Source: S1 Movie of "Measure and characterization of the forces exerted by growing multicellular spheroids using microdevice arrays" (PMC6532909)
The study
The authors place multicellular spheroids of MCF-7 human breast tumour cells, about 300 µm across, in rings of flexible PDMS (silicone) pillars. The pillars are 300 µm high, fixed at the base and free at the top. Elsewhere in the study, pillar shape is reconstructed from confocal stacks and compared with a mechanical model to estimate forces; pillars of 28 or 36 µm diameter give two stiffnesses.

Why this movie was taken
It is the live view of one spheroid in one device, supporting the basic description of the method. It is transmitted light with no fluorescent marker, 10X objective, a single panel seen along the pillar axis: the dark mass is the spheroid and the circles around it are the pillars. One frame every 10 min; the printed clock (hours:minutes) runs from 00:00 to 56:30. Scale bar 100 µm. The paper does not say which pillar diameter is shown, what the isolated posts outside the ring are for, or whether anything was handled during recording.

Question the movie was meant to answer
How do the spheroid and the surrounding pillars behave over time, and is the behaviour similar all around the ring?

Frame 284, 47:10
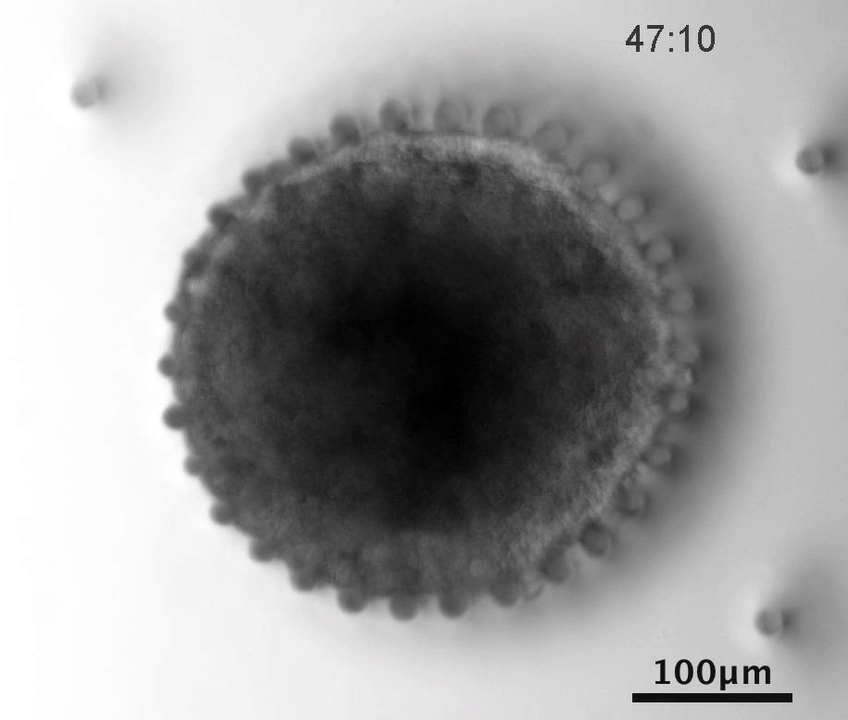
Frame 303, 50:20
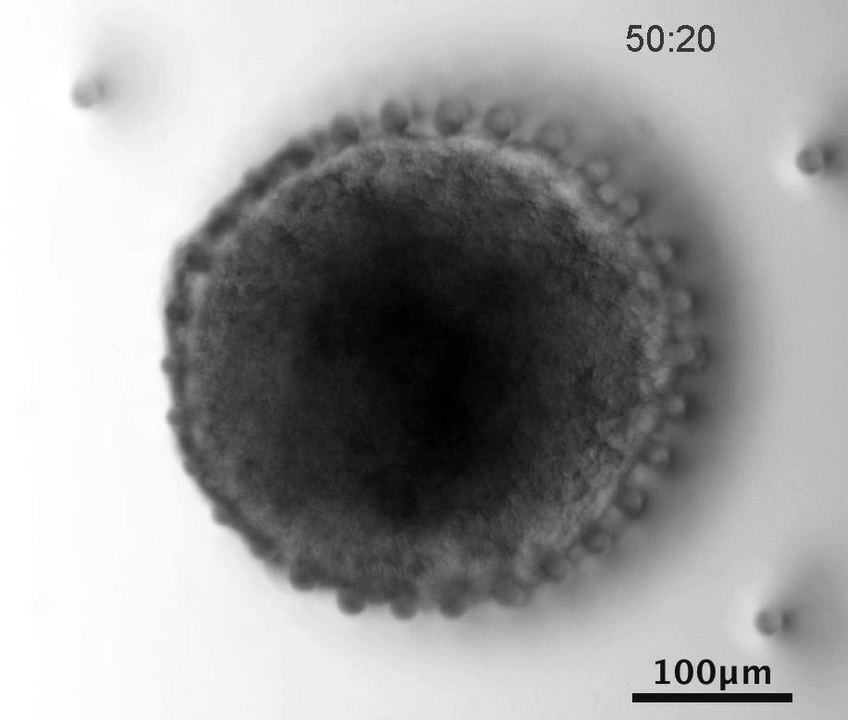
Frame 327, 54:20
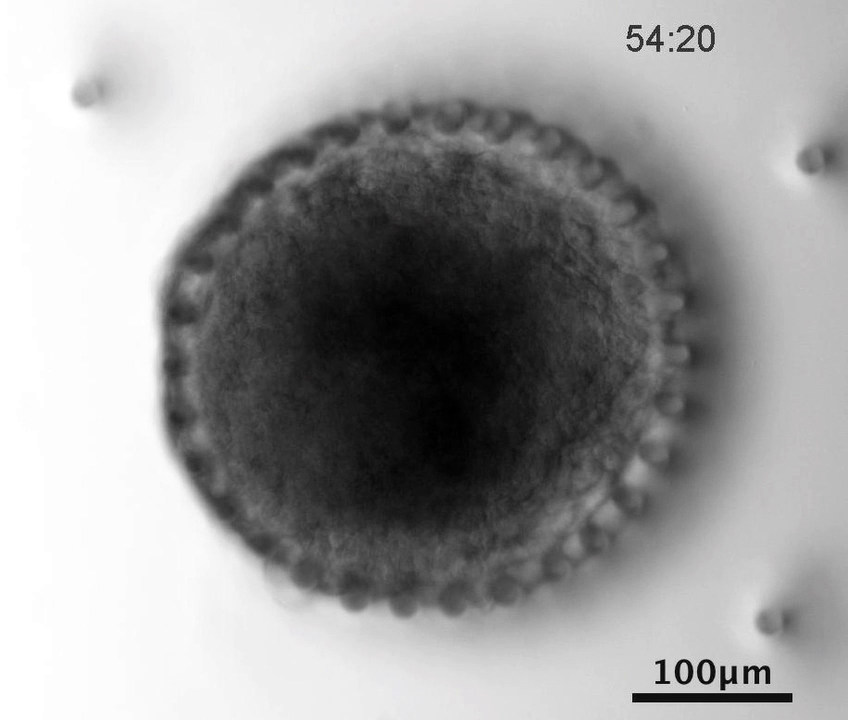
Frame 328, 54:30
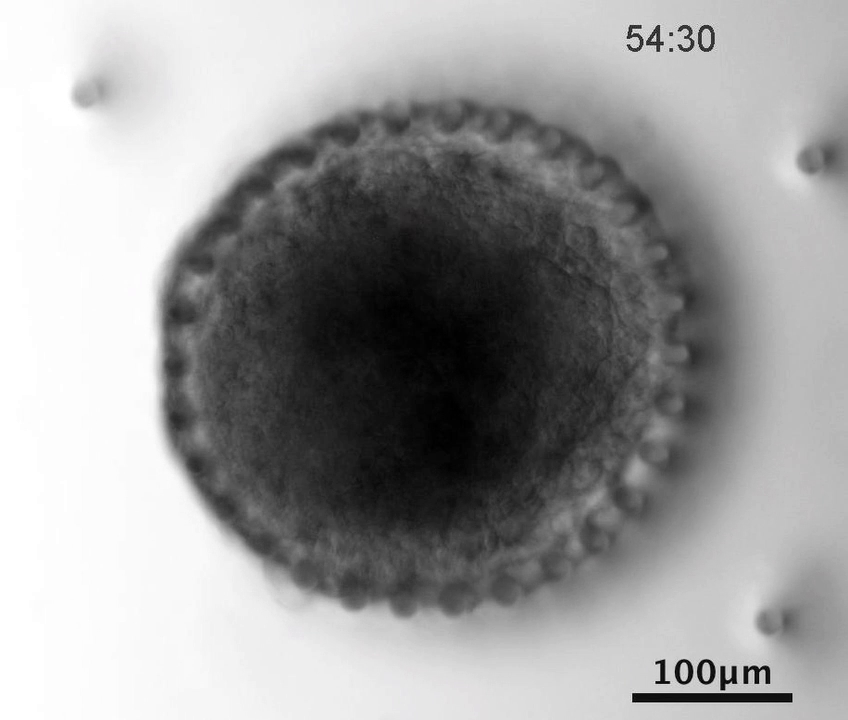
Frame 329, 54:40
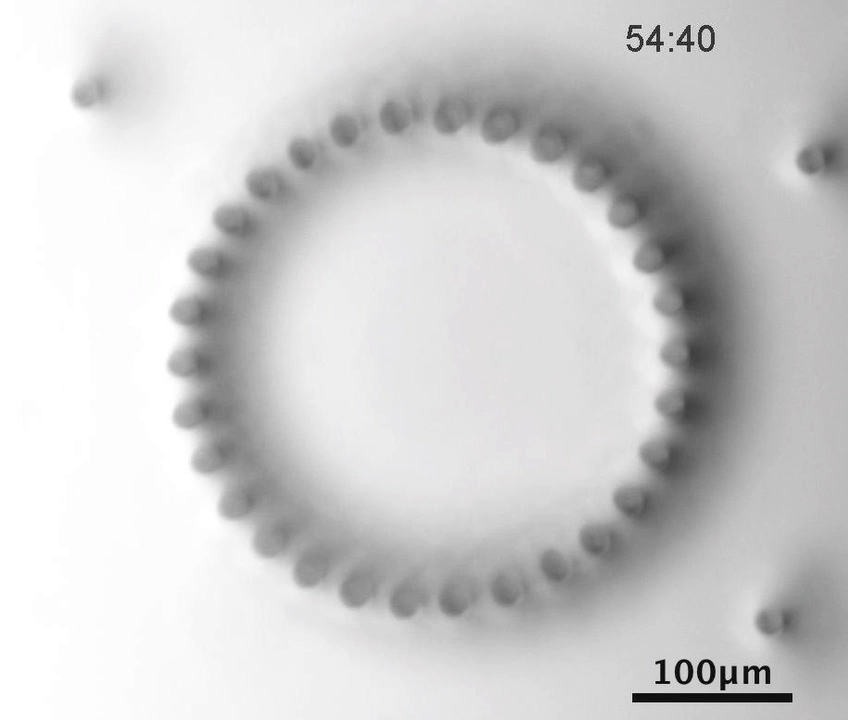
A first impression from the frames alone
Confined tumour cells escape between the pillars and join into a continuous band around their outer faces. Tissue fills the gaps between left posts from about 45:00. It forms a continuous outer band there by 50:20 and a nearly complete arc over the left, top and upper right by 54:20. The upper right is capped before the top posts are fully bridged, so enclosure probably starts at more than one site. Faint films appear at the left shoulder by about 50:00 and outside the lower left from about 53:00, which may be leading edges. The background does not lead one to expect this, and it turns the pillars from a wall around the tissue into inclusions within it, so a bend no longer means simple pushing from inside. Active crawling with cell-cell rejoining is my inference; growth extruding tissue, or tissue overlapping the posts at another height, remains possible.

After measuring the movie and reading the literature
Tumour tissue fills pillar gaps, perhaps joining outside
In one device, after about two days a growing breast-tumour ball fills the gaps between the soft pillars on its left side until its edge is smooth, and at about half of those pillars the dark edge then reaches a few micrometres further out, as if the tissue were joining outside them.

The decisive test, depth-resolved imaging of cells and posts, does not exist for this movie, and the ring is a single case. The claim is limited accordingly.

A spheroid in a ring of separate posts is usually drawn as a ball pressing on a fence. Here tissue fills the openings. On the left, 8 of 8 gaps fill outward by more than 3 µm between frames 278-286 and 324-328, and gaps flush with their neighbouring posts go from 0 to 7 of 8, at each of three thresholds. The toothed edge, 19 µm deep at frame 200, is flat by frame 306, about 50:50, while the outline at the posts stays level to frame 303. Drift, illumination and the empty-device control do not explain this.

Whether tissue then joins outside is less firm. The edge advances more than 2 µm at 5 of 8 left posts, but at 3 or 6 with stricter or looser thresholds, and post bending may contribute. Posts remain visible inside the edge with bright windows behind them, and translucent films arch outside at two sites. These favour a thin outer rim over tissue hanging above the pillar tops, which is not excluded. At the top, 7 of 7 gaps fill later; in the upper right 4 of 4 advance, but shadow spoils the flush test and only 6% of the outer annulus is dark. In the lower right 1 of 5 gaps advances and no post. The reader's nearly complete outer arc is therefore not confirmed by measurement.

I infer that cohesive lobes extrude or spread through gaps and meet outside some posts. Joining is unproven and crawling untested.

The source paper describes uniform growth and radial displacement, and its force model loads pillars from one side. Its sections show E-cadherin-positive lobes around 4 of 4 day-4 spheroids, without a clear outer ring. Gap lobes are therefore in its data, undiscussed; the rim is not reported.

The nearest paper opened shows normal epithelial cells lining both sides of a pillar cage through its gaps, and reports that MCF-7 do not pass the pillars. That counts against the rim here. What remains new is the time course of gap filling and a possible rim, in one open MCF-7 ring. If real, a purely inside-push model would fail for enclosed posts after about 50 h. The earlier device paper could not be read and may already show this.

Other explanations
1. Tissue overhanging the free pillar tops and projecting over them (about 25%). For: spheroids are free at the top and the day-4 sketch shows tissue above the tips. Against: gap-first filling, posts still visible, bright windows, comparable sharpness. Needs z; not excluded.
2. Outward pillar deflection as the whole cause (about 10%). For: apparent left post centres move from 6-7 to 10-11 to 12-14 µm at frames 100, 255, 284 (biased by tissue filling); tip deflections of about 12-27 µm are plotted. Against: 8 of 8 left gaps fill while the median post outline is flat to frame 303; spreading the ring widens gaps; films are not PDMS. As a PARTIAL cause it is likely: it could supply some or all of the late 2-7 µm advance at posts, leaving gap filling without a true outer rim.
3. Focus, illumination or drift (<5%): checks.
4. Shed cells or debris coating the outside (about 5%): does not predict ordered gap filling.
Within the favoured geometry: extrusion plus adhesion versus active migration, undecided.

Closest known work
Nearest: PMC10177551 (opened, passages read; figures not seen). 24-pillar cage, 5 µm gaps, fibronectin-coated, closed top and bottom. MCF10A/HaCaT make double-layered tubes whose inner and outer cells touch through the gaps: same geometry. It reports MCF7 filling the cavity with NO transmigration by 7 days, which speaks against the rim here. What is left as new: a time course of gap filling, and a possible outer rim, for MCF-7 in one open 300 µm ring with no coating mentioned.
PMC6532909 (source, opened): gap lobes in sections, no rim described.
PMC5993719 (passages read): spheroids rupture agarose after about 30 h; no posts.
PMC12634667 (passages read): pillar arrays as barriers; no enclosure in those passages.
PMC4309897 (abstract only): contractile closure over non-adherent gaps, possible mechanism.
PMC4696517 (abstract only): single mitotic cells pushed out of pillars.
The 2014 Lab on a Chip device paper (Aoun) did not come up in searches and was not read; it used time-lapse of these devices and could show this.

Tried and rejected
Post tracking after frame 303 failed (values jump between about -1 and 19 µm), so late deflection and true rim thickness are unknown. Threshold test: gap filling on the left is the same at 0.75, 0.85 and 0.9, but the post advance is not (3, 5 and 6 of 8), so a full outer band on the left is not claimed by measurement. The annulus reaching 100% dark uses one fixed radius and cannot separate rim from displaced post. Upper-right flush test rejected: scored flush before filling because of shadow. Multiple initiation sites: top and upper-right gaps rise together after about frame 306; the upper-right-first order is only by eye, not established. Left bias may be optical or from placement, as the shadow is asymmetric from the start. Emptying at frame 329 is a cut or handling, not biology.

